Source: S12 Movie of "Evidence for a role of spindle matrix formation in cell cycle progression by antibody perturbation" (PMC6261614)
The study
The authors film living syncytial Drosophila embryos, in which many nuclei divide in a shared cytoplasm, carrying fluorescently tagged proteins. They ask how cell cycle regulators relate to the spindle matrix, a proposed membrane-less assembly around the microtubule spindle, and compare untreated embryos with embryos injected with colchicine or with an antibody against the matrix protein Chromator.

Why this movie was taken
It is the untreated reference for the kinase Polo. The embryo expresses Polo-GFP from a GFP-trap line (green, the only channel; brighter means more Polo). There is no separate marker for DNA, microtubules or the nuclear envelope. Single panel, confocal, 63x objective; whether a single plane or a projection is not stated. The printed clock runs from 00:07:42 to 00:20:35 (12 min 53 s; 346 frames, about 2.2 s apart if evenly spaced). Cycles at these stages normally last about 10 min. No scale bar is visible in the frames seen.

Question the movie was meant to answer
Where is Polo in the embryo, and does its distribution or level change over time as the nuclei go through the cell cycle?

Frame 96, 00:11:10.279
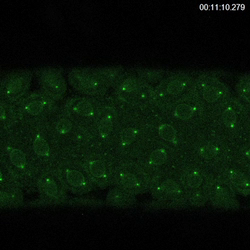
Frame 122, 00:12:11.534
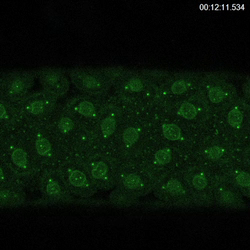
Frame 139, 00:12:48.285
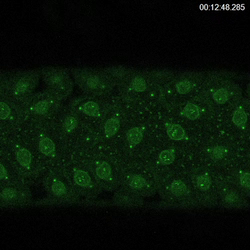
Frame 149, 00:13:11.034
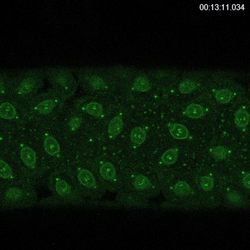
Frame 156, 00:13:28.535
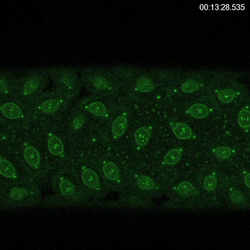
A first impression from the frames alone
A nucleus with one visible pole appears to borrow a neighbour's pole and still goes through anaphase. Seen: the nucleus has one centrosome against its rim and looks blurred around 13:07-13:46. By 15:22-16:11 its Polo-filled region stretches toward a pole already serving the neighbouring spindle, so the two form a V with a common tip until about 17:19. A Polo patch then appears midway along it, perhaps slightly after neighbouring midzones. At 18:45 the common tip resolves into one doublet only. Inference: a half spindle captured a neighbour's aster and became functionally bipolar, without a long visible delay. If so, two daughter nuclei would share one centrosome pair and should fail or fuse in the next cycle. Alternative: the nucleus's true second pole lies below the section and the overlap is only in projection.

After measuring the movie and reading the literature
A nucleus seems to borrow its neighbour's pole
In one living fly embryo, one nucleus with only one attached centrosome appears to build its spindle onto a neighbour's pole and divides slightly late, while a free centrosome lies unused nearby; attachment to the borrowed pole is inferred, not seen.

The tests that would settle this could not be run: depth imaging of the shared tip, tubulin to show attachment, a DNA marker, and a view of the daughters' next mitosis. What follows is one nucleus, among 17 spindles measured, in one embryo.

The observation holds. The hazy nucleus carries one centrosome on its rim as mitosis begins, while another centrosome, which the first reader did not mention, lies free nearby. By elimination the free one is probably its detached sister, because the neighbouring dots sit on their own nuclei. Spacing supports this only weakly: an unrelated pair is equally close.

From about frame 209 the Polo-filled region reaches the neighbour's left pole. Along that line two bands then separate, as in ordinary spindles. Their fitted onset, frame 215, is later than in 16 of 16 other spindles (185.5-207, median 196). That is about 42 s after the median but only about 18 s after the latest, and the fit is the second weakest of the 17. So the reader's 'no long delay' is fair: there is probably a short one. The axis lengthens from 21 to 35 px, much as the neighbour's does, while the distance to the free centrosome stays at 23-28 px. A midzone forms near the middle.

The main rival is a second pole hidden below the borrowed one. The tip is not brighter than a single centrosome, but that test cannot see a deeper one. Stronger evidence is that after the focus change at frame 296 there is one doublet at each of the four expected places and no fifth, and that a hidden pole would have to follow the borrowed one throughout elongation. I give it about 15%. A different blurred spindle at the upper edge has an unseen far pole, so hidden poles do occur here.

Seen: shape, band separation, elongation, midzone and doublets. Untested: capture by microtubules, the cause of the delay, and failure or fusion in the next cycle.

None of four other movies shows a clear case; three lack a centrosome marker and one is arrested. The source text passages read and Fig 7 do not report it. The nearest paper opened shows two spindles sharing one MTOC in fixed parthenogenetic D. ananassae embryos, with capture of a neighbour's aster inferred. What remains new is one live example in an untreated embryo, followed through anaphase.

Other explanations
(a) A hidden second pole below the plane, overlapping NL in projection. For: the hazy nucleus; an upper-edge spindle also has a far pole that is not seen; NL's single brightness cannot exclude an out-of-focus spot. Against: it would have to follow NL in projection through 14 px of elongation, no extra doublet appears after the refocus at frame 296, and the free orphan can account for the missing sister. The refocus depth is unknown. Likelihood 0.15.
(b) An independent, self-organised pole without a centrosome that merely touches NL. For: the contact is late. Against: bands and elongation run up to the NL spot. Likelihood 0.05.
(c) The orphan was left by another nucleus and H's sister is elsewhere. For: unrelated pairs can have the same spacing (NR-Ca). Against: other local dots sit on nuclei. Likelihood 0.3; affects the origin and partly strengthens (a).
(d) Late anaphase is just position in the mitotic wave or poor focus. For: onset varies from 185.5 to 207 and the fit is weak. Against: the nearest spindles start at 191-197. Likelihood 0.2; affects only the delay.
(e) Display or tracking artefact. Against: continuous tracks, no duplicate frames. Likelihood 0.01.

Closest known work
PMC9910410 (opened, passages) is nearest: in parthenogenetic Drosophila ananassae two spindles in the second mitosis share one MTOC (27.1% category 2, 3.4% category 5), and the authors infer that an anastral pole is caught by a neighbour's aster. Same: a spindle short of a centrosome joined to a neighbour's pole. Differs: fixed, haploid, parthenogenetic second-cycle embryos with de novo centrosomes. Left as new: one live instance in a later, untreated syncytial cycle, with a free centrosome nearby, followed through anaphase to doublet separation.
PMC5004617 (opened, passages): centrosomes detach from spindles in Bsg25D-null embryos; no shared pole in the passages returned.
PMC9210305 (opened, passages): centrocortin mutants, wide centrosome separation perhaps from detachment; no shared pole in the passages returned.
PMC10911390 (search opening only): aster positioning in fly explants.
From memory only, not tested: shared or fused spindles in daughterless-abo-like and furrow mutants, and delayed anaphase in single syncytial nuclei (not returned by).

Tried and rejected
Two dots at the V tip at frame 217 as two centrosomes: rejected, the inner one is a hazy pole mass as at other poles. Doubled tip brightness: not found, but blind to a deeper centrosome. An extra doublet after refocus: not found. An H-orphan spindle: no signal above flanks, where the same measure detects real spindles. On-axis contrast as proof of attachment: dropped, it is high before contact. Pair spacing as proof of sisterhood: dropped, NR-Ca has the same spacing. Daughter nuclei beside the shared doublet: too faint to assign. A second V at the upper edge: unresolved.

